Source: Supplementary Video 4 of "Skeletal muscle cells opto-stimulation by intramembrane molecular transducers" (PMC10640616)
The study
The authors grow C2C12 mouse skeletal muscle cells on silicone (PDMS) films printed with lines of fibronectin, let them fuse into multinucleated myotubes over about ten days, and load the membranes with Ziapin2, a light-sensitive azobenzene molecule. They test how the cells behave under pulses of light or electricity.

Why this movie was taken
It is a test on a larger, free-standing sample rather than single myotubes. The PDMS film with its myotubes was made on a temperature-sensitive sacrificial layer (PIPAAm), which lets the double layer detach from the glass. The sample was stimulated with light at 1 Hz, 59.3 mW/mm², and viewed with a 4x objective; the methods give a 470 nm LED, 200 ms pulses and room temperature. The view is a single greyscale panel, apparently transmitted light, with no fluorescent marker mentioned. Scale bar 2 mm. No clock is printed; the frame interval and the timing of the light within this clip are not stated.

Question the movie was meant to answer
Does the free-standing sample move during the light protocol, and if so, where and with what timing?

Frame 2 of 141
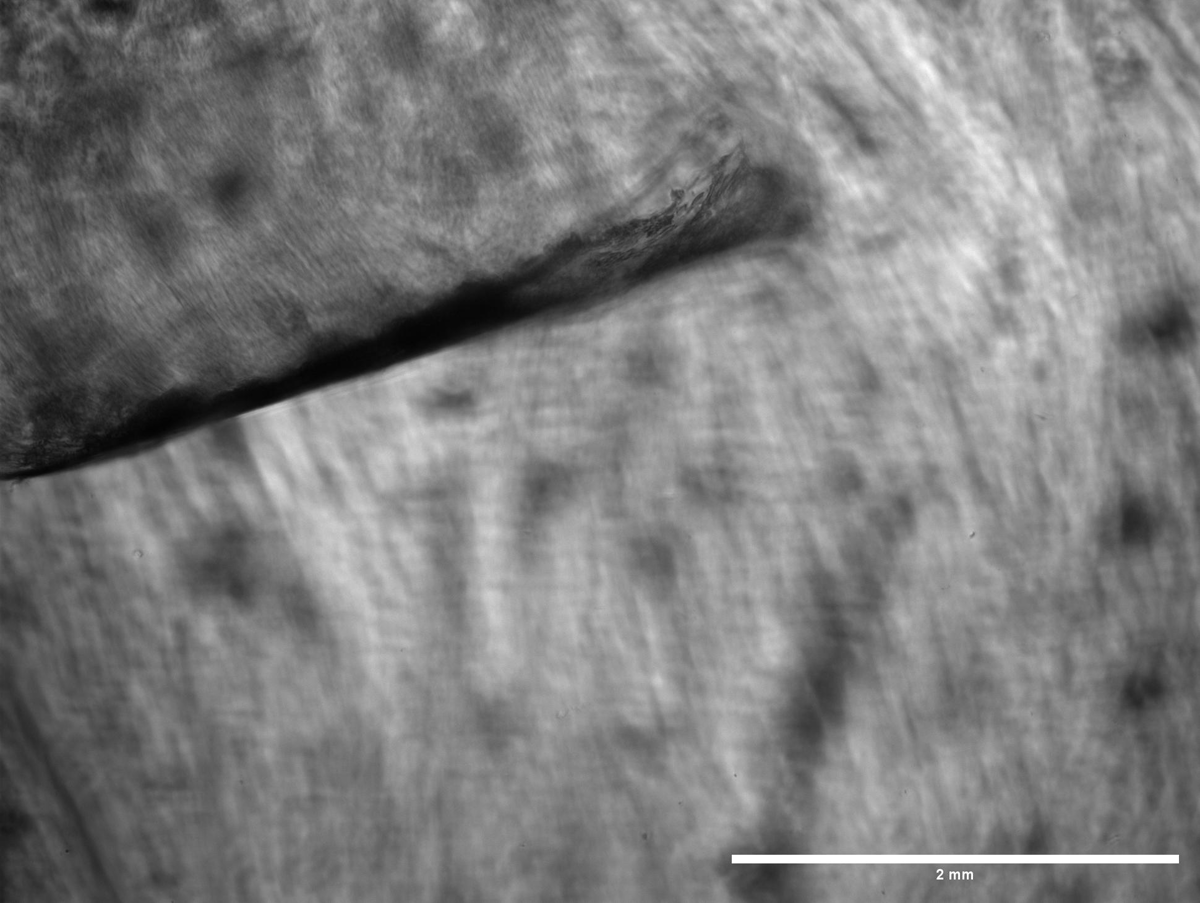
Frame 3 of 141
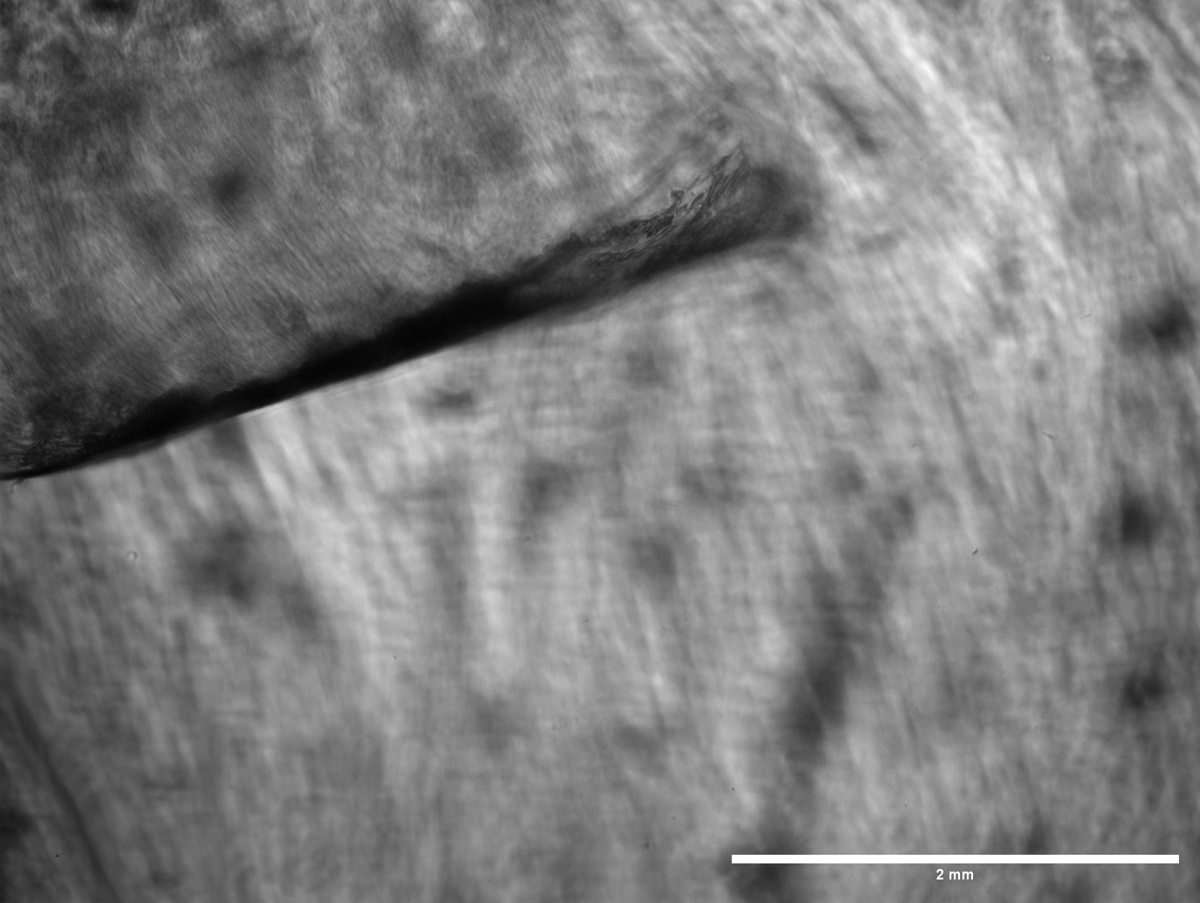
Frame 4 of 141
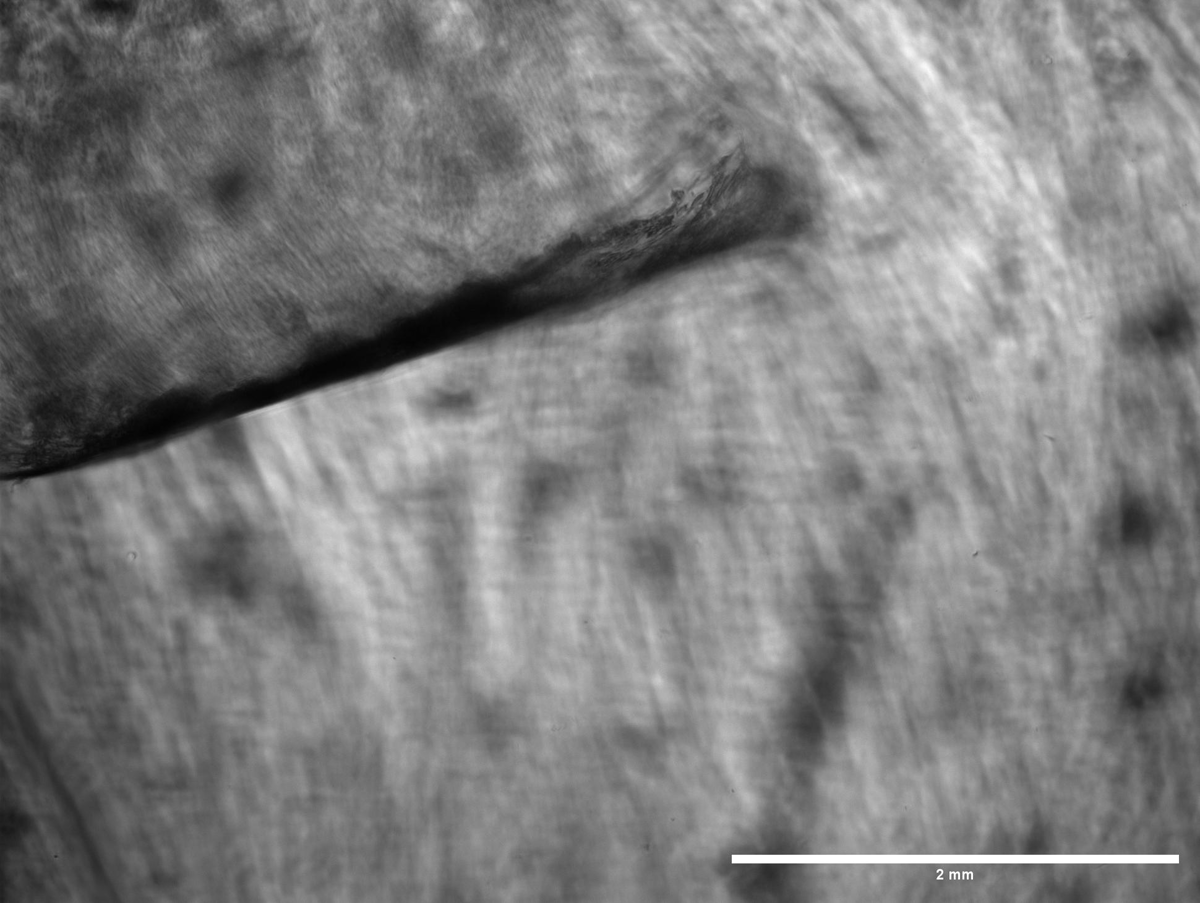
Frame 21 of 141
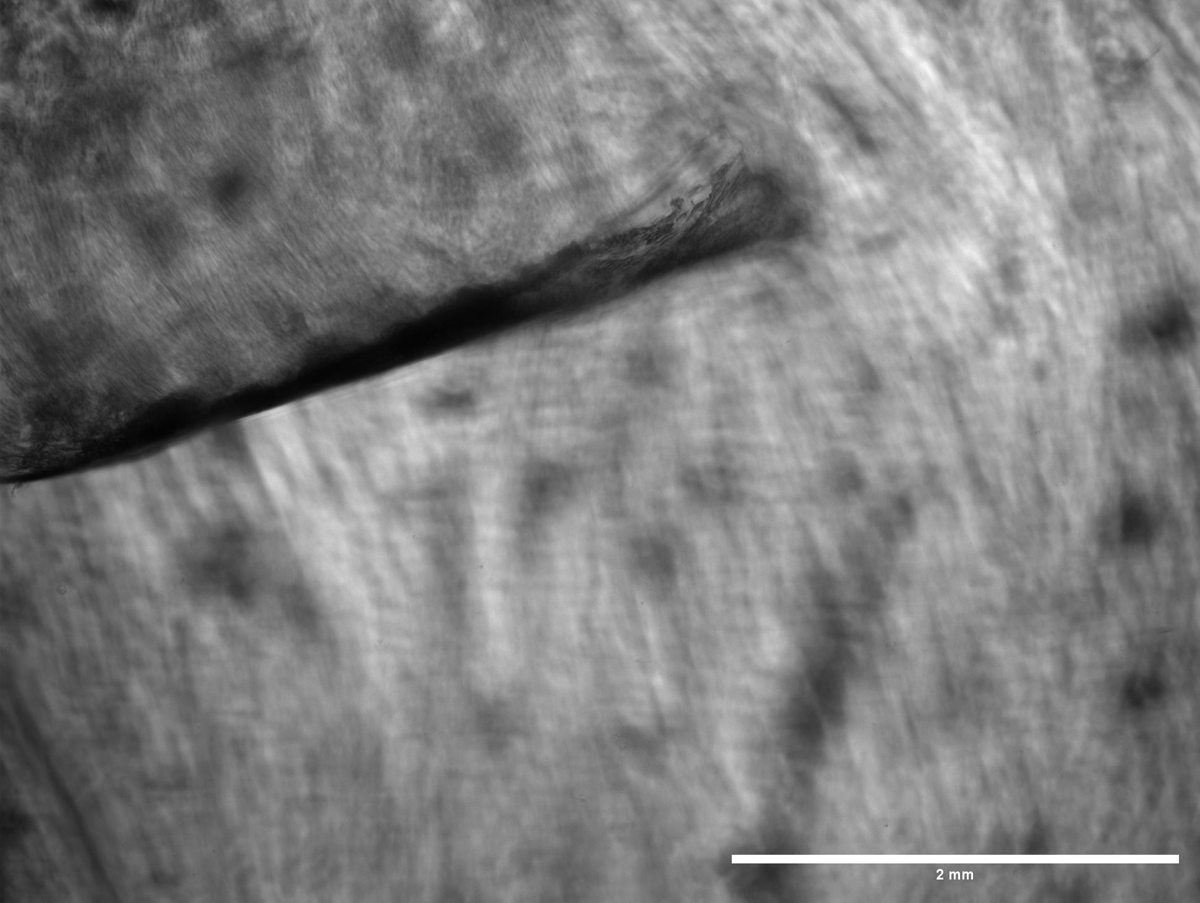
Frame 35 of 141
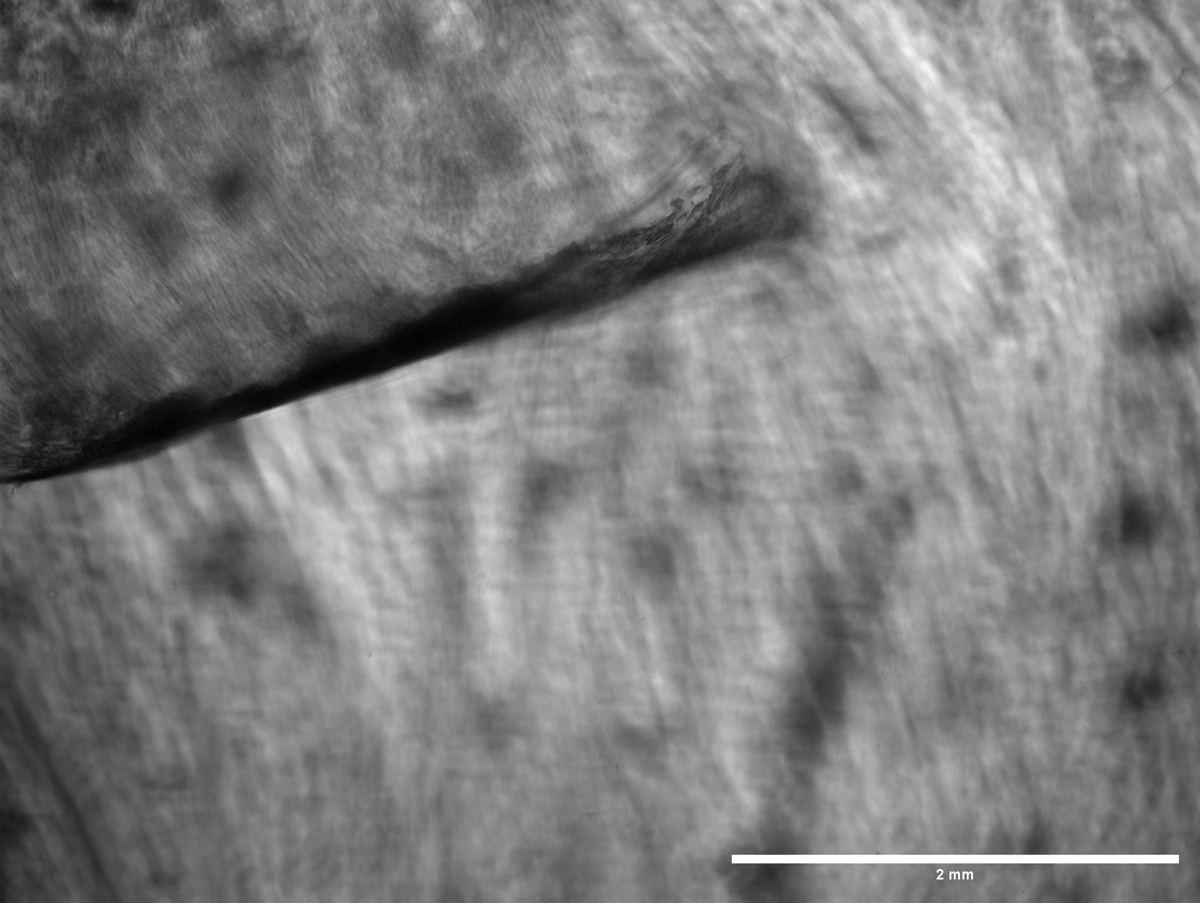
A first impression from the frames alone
The free film takes a new rest position at onset, just before the first twitch peak, and does not recover it between beats. Frames: the kymograph edge is flat through frame 15, steps toward the blurred tissue at frame 16, and every later rest returns to the new level. Earlier measurement put the step at about 12-25 µm. The blurred tissue stays in register, so the stage did not jog. Notes: the step is large at the fold and tip but only a few micrometres in the myotubes beside them, whereas the twitch carries those myotubes along, so the two motions have different spatial patterns. Later frames at the same beat phase as frame 16 show no comparable extra displacement, so it is not simply an early twitch. Inference: the first activation may release a stuck edge (stick-slip on residual PIPAAm or glass), or light may add a sustained change, such as raised resting tone or a direct Ziapin2 or thermal effect on the film. A splice between two recordings is also possible. A light-set tone shift separate from twitching would be new for this preparation; slip is the duller and somewhat likelier reading.

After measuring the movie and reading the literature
Muscle film's onset jump marks missing video time
In this one clip the muscle sheet seems to jump to a new resting place as its beating begins, but floating specks lose continuity at that same frame, so the clip very probably skips time there and the jump may be mostly slow drift that was already under way.

A muscle film peeled off glass is a soft sheet in fluid. If its resting edge moved when light began, before any twitch, that could mean raised muscle tone or a stuck edge letting go. The first reader saw such a step at frame 16. There is one movie, one sample and one onset to judge it by, with no timestamps and no cell-free control.

The step is real: about 3-4 px, roughly 12-20 µm, in 8 of 8 edge columns, while the blurred tissue stays still to about 0.1 px. It does not come back between beats, and frame 16 is not merely a caught twitch.

But frames 15 and 16 are not neighbours in time. Specks drifting in the medium act as a clock. Of 140 frame-to-frame transitions, only this one loses more than half of them (27% kept; median 100%). Position-based linking agrees. Later twitches, which move the edge up to about 15 px, leave the specks trackable. A smaller break between frames 2 and 3 closes when about eight frames are skipped, so the method detects a gap. I put missing time at about 95%.

What filled the gap is inferred. The edge was already creeping at 0.05-0.08 px per frame. Over 182 patches the step resembles that creep (cosine 0.94) and not the twitch (0.23), and equals about 43 frames of it. Some measurements do not fit neatly. Particle extrapolation could not measure the gap. Near and far film give 46 and 31 frames. Creep during the train is slower, with only moderate likeness to the step (0.47). One ring-shaped speck would suggest 70-100 frames. A slip using the film's softest bending mode could also look like creep. I therefore give drift as the main cause about 75%.

In the other three movies, of attached myotubes, 0 of 3 show a step before a twitch. All three contain patches whose between-beat level rises during stimulation, though one patch of nine does not. The paper plots this in Fig. 3b, S3 and S4; the passages I read do not discuss it. Video 4 itself is described only as macroscopic movement.

So the new rest position is confirmed, but an abrupt light-set change is not shown. The reader's own listed alternative, a splice, is best supported. A true tone change or slip could hide in the missing interval; I give that 10%. The raw time-stamped recording would decide: drift predicts a smooth ramp, slip or tone a jump. Until then, baseline and onset timing should not be measured from this clip.

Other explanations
1. Two separate recordings joined rather than trimmed frames: same consequence; register of about 0.1 px says the same placement. Part of claim A.

2. One-time stick-slip release at first activation, inside the gap: about 0.10 as main cause. For: a slip could use the same soft bending mode as the drift. Against: pre-existing drift in the same pattern makes it unnecessary. A slip without a time gap does not explain the specks: film motion of up to about 15 px in later twitches leaves them trackable. Untested inside the gap.

3. Light-set tone or incomplete relaxation after beats: about 0.12 as main cause; a minor share is plausible. For: raised between-beat levels in 3 of 3 other movies and in 8 of 8 printed traces counted by trace (six in Fig. S3, two in S4; some may repeat the same cell). Against: in those the rise comes with or after a twitch and usually builds beat by beat, while here it is complete by frame 16; step map and twitch map differ.

4. Direct thermal or Ziapin2 effect on the film: about 0.03. The drift precedes any visible response; Fig. 4a gives a lit spot of 1.47 mm² at 4x, smaller than this field. Not testable without cell-free film.

5. Frame 16 as an early twitch phase: rejected as sole cause. It fits the foot of the later phase curve and later rests stay there.

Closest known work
Nearest, opened in passages and figures: PMC10640616 (the source). Same: cells, Ziapin2, light; plotted drift and incomplete return between beats. Differs: attached single myotubes, offset follows a twitch. Left as new: nothing biological established; only that Video 4 has missing time at its onset.

PMC10427763 (passages read): optogenetic myotube contractility with relaxation times. Passages found report no rest-position shift.

PMC9984557 (passages read): Ziapin2 in human stem-cell-derived heart cells; diastolic Ca2+ comparable with and without light. Different cell type and no film position; weak evidence on tone.

PMC2883552 and PMC9126583 (search listings only, not opened): cantilever muscle and a review of force methods; leads only.

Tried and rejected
Stage jog: rejected, blurred tissue registers to about 0.1 px. Identical repeated frames: none. Exposure change: mean grey 125.88 at frame 15, 125.87 at frame 16, so brightness gives no sign of a splice, which is neutral to slightly against two separate recordings. Measuring the gap by particle advection: failed, at chance for 0-150 frames. Matching particles by appearance over +-90 px at 15->16: 7 of 26 score above 0.8 but shifts point in inconsistent directions, so identities are not trusted. Late-train drift as the same mode: only moderate match, cosine 0.47 with the step. Fluid thrown by twitches: later twitch onsets keep particles trackable; a unique, much stronger flow burst at onset is not formally excluded. Two auto-tracked patches in other movies, Video 3 (220,744) and Video 1 (636,692), drift or jump and were not relied on. One registration run failed on a software option and was redone.

